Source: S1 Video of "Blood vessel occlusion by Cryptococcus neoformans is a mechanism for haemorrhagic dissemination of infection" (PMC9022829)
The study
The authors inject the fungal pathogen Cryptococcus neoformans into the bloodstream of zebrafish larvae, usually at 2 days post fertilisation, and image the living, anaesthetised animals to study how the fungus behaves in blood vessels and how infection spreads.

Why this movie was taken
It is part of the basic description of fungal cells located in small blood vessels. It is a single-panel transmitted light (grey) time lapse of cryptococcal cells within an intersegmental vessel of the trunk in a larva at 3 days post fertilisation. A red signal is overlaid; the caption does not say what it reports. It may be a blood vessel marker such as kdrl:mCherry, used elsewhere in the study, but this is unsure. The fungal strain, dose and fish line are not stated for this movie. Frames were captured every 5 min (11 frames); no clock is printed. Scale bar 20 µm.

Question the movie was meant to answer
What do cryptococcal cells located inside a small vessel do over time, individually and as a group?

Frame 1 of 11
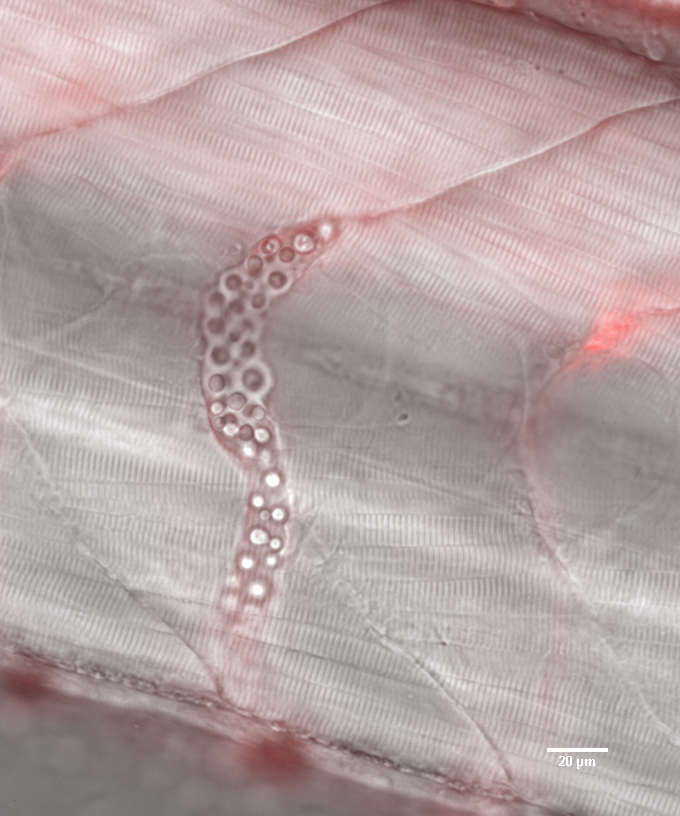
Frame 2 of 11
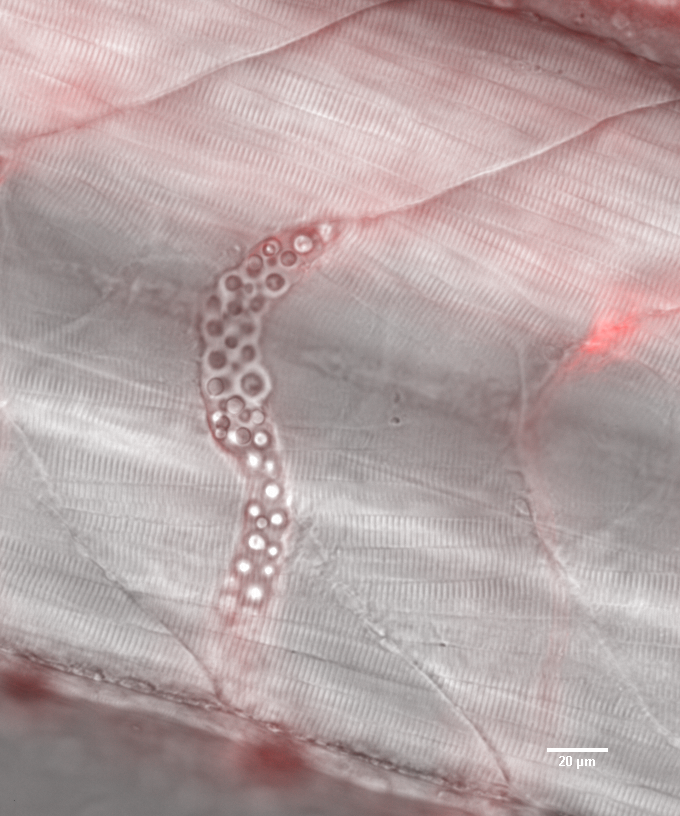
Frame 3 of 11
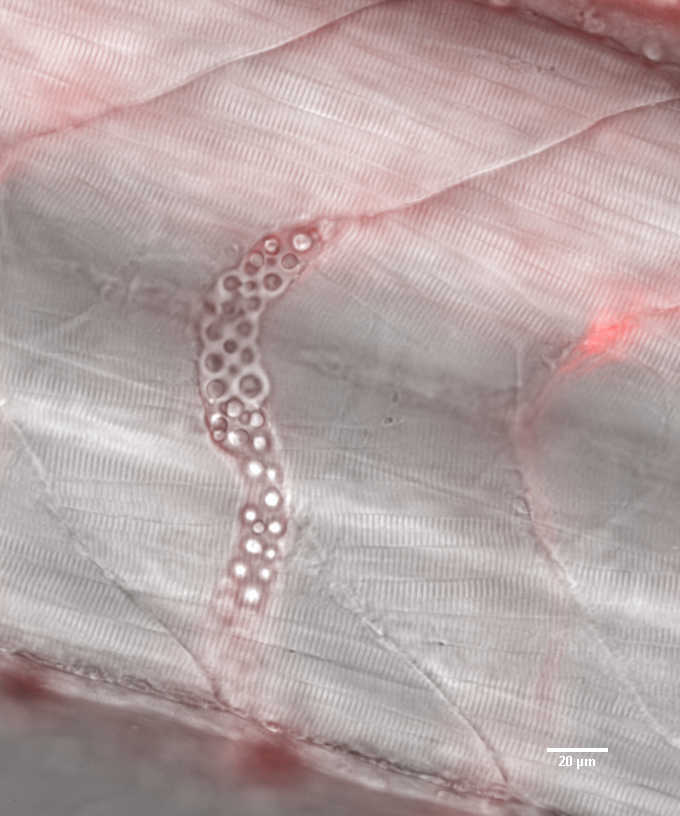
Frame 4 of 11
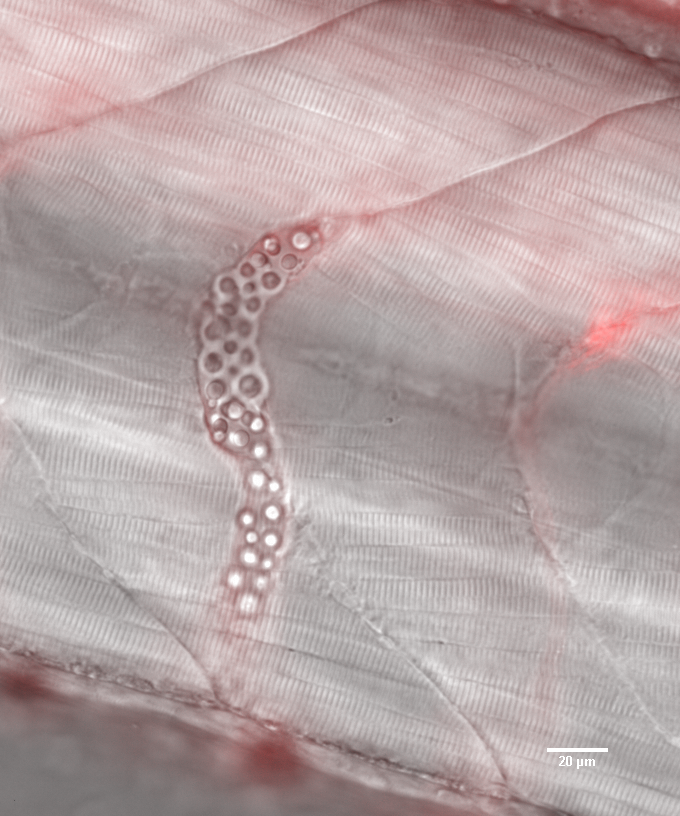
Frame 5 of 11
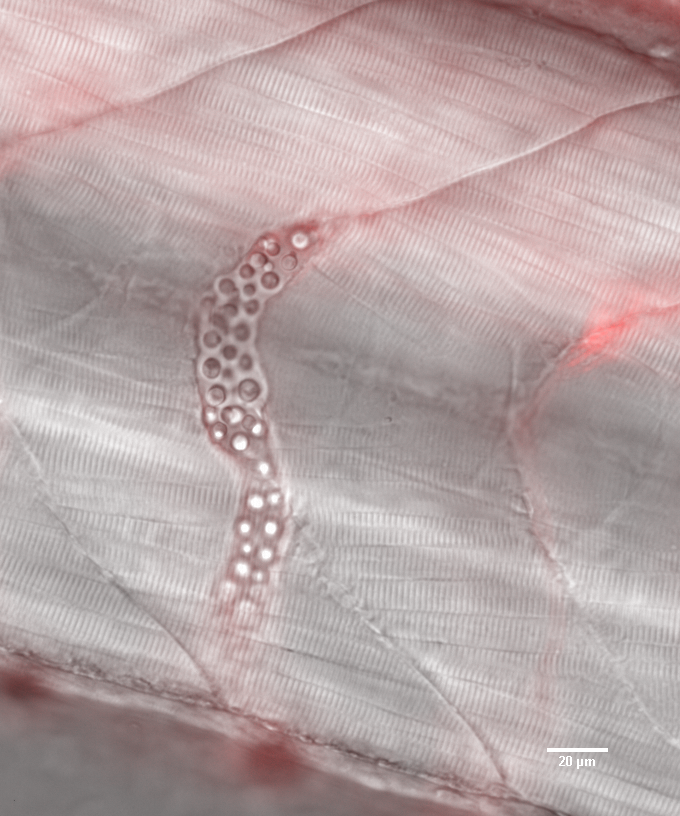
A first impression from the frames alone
An apparently occluding fungal plug flows slowly as a deformable pack, with cells changing neighbours. Seen: yeasts slide past each other through a neck, creep one way for about 30 min, slow sharply at frame 8, then rest. The lower cells stop first and the upper ones settle for a few more frames. Established: blood cells normally cross such vessels in seconds. Inference: the occlusion is mobile and not a rigid clot or an adherent mass, and slippery capsules may allow the sliding. A plug that can creep could redistribute or release yeasts long after trapping.

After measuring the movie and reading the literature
A fungal blood vessel plug creeps, then jams
In one vessel of one living zebrafish, a column of yeast crept about 15-25 micrometres through a narrow neck in roughly half an hour and then nearly stopped, with some cells shifting past their neighbours, although the paper says such masses do not move along vessels.

What cannot be tested comes first: this is one vessel in one larva, one focal plane, 5 min sampling, no second movie, and no record of flow, heartbeat or pressure. The cause of the motion is therefore inference.

Small trunk vessels in infected zebrafish larvae can fill with Cryptococcus. The source paper says established masses show no evidence of movement along vessels. Its own S1 Video, added to show budding, shows a column that does move.

After drift removal, 5 of 5 tissue patches stay within 1.7 px. All 9 cells followed in and below the neck travel 47-77 px (15-25 um) ventrally by frame 8, about 0.57 um/min, without one reversed step in 63. They then slow to the 1 px localisation limit. Above the neck, 11 of 14 tracks pass a forward-backward check; 9 of those move 16-26 px and the most dorsal hardly moves. Two upper cells still settle after the lower ones stop. The reader's creep, slowdown and late settling are real.

The 'cells changing neighbours' part needs narrowing. Six of 18 near pairs change separation by more than 8 px, but 12 do not, and only 2 of 36 pairs swap order along the vessel, one of them marginally. The pack shears and rearranges a little; it does not mix freely.

I also measured vessel width under six settings. The lower segment widens in 5-6 of 6 rows and the upper narrows in 7-8 of 10, while the neck is unchanged and the part just above it gives no consistent sign. Nearby muscle contrast changes little, so a large focus shift is unlikely, but the lower vessel is blurred and the red signal is unidentified.

The best explanation (about 55%) is a soft pack driven by slow pressure or vessel recoil that yields at the neck and jams. Budding probably adds to it and the caption claims it, but steady growth does not predict an eightfold slowdown. A settling of the mounted larva is a serious rival: tissue drift fades at the same time (rho 0.58, p 0.08 over all steps), although not step by step during the moving phase (rho -0.04, seven points). Capsule lubrication and release of yeasts are untested, and the lower cells stop rather than leave.

No figure opened (Figs 1, 4-7, S5) shows movement of a mass. Viscous occluding aggregates are described for meningococcus, and sudden arrest of single yeasts in mouse brain. What is left as new is the measured creep of one cryptococcal plug, which qualifies a sentence in the paper.

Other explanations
1. Budding growth pushes the column (the authors' use of the movie), about 20% as main driver, likely a minor contributor. For: caption says bud growth; the column stretches from a near-fixed dorsal end; small profiles appear. Against: roughly eightfold slowdown by frames 8-11; upper segment narrows in 7-8 of 10 rows. Missing test: a cell count in three dimensions; one plane does not allow it.
2. Mounting or anaesthesia transient squeezing the trunk, about 20%. For: tissue drift also fades at frames 7-8; drift and flow correlate over 10 steps (rho 0.58, p 0.08). Against: no correlation within the 7 moving steps (rho -0.04), though 7 points is weak; affine strain below 0.4%. Not excluded.
3. Stage drift, focus change or repeated frames as the cause of movement: under 5%. 5 of 5 tissue patches static; frames all differ. Focus could still affect width.
4. Reversible rocking aliased by 5 min sampling: about 5%. 0 of 63 steps reverse; faster rocking on top of the creep is untested.
5. Rigid clot or fixed adherent mass: rejected for the mid and lower column because it moves and shears; the dorsal end (cell c, probably a) may be wedged or adherent.

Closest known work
Nearest opened: PMC9022829, the source. Same movie; trapping, proliferation, capsule envelope, dilation. It states no movement of masses. New: measured creep, slowdown and opposite width changes in one vessel.
PMC8316345 (opened, passages): Neisseria meningitidis forms 'viscous aggregates' participating in vessel occlusion, citing Bonazzi 2018 in Cell (not opened). Same kind: flowing, occluding pathogen aggregate. Differs: bacteria with pili; here encapsulated yeast.
PMC4969284 (opened, passages): mouse brain review; single yeasts stop suddenly without rolling, beads arrest alike. Differs: no packed column.
PMC12904584 (opened, passages): Cryptococcus can completely block mouse brain capillaries; no plug flow in passages read.
PMC7671188 (abstract only): microemboli cleared by angiophagy, a different route.
No account of a creeping cryptococcal plug in 9 searches, titles and abstracts only.

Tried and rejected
Direct patch matching to frame 1 jumped by one muscle stripe or onto the fixed scale bar; replaced by stepwise affine. Automatic tracks of lower cells hit the 12 px limit and hopped between look-alikes; discarded and relinked by hand. Tracks a, f and g failed the 2 px forward-backward check. Wall shift by profile correlation was corrupted by moving cells. Claim that right-hand cells broadly overtake left-hand ones: rejected, 2 of 36 order swaps. Claim that the vessel widens just above the neck: dropped, threshold-dependent. Volume balance: not claimed, widths include the wall and one plane is seen.

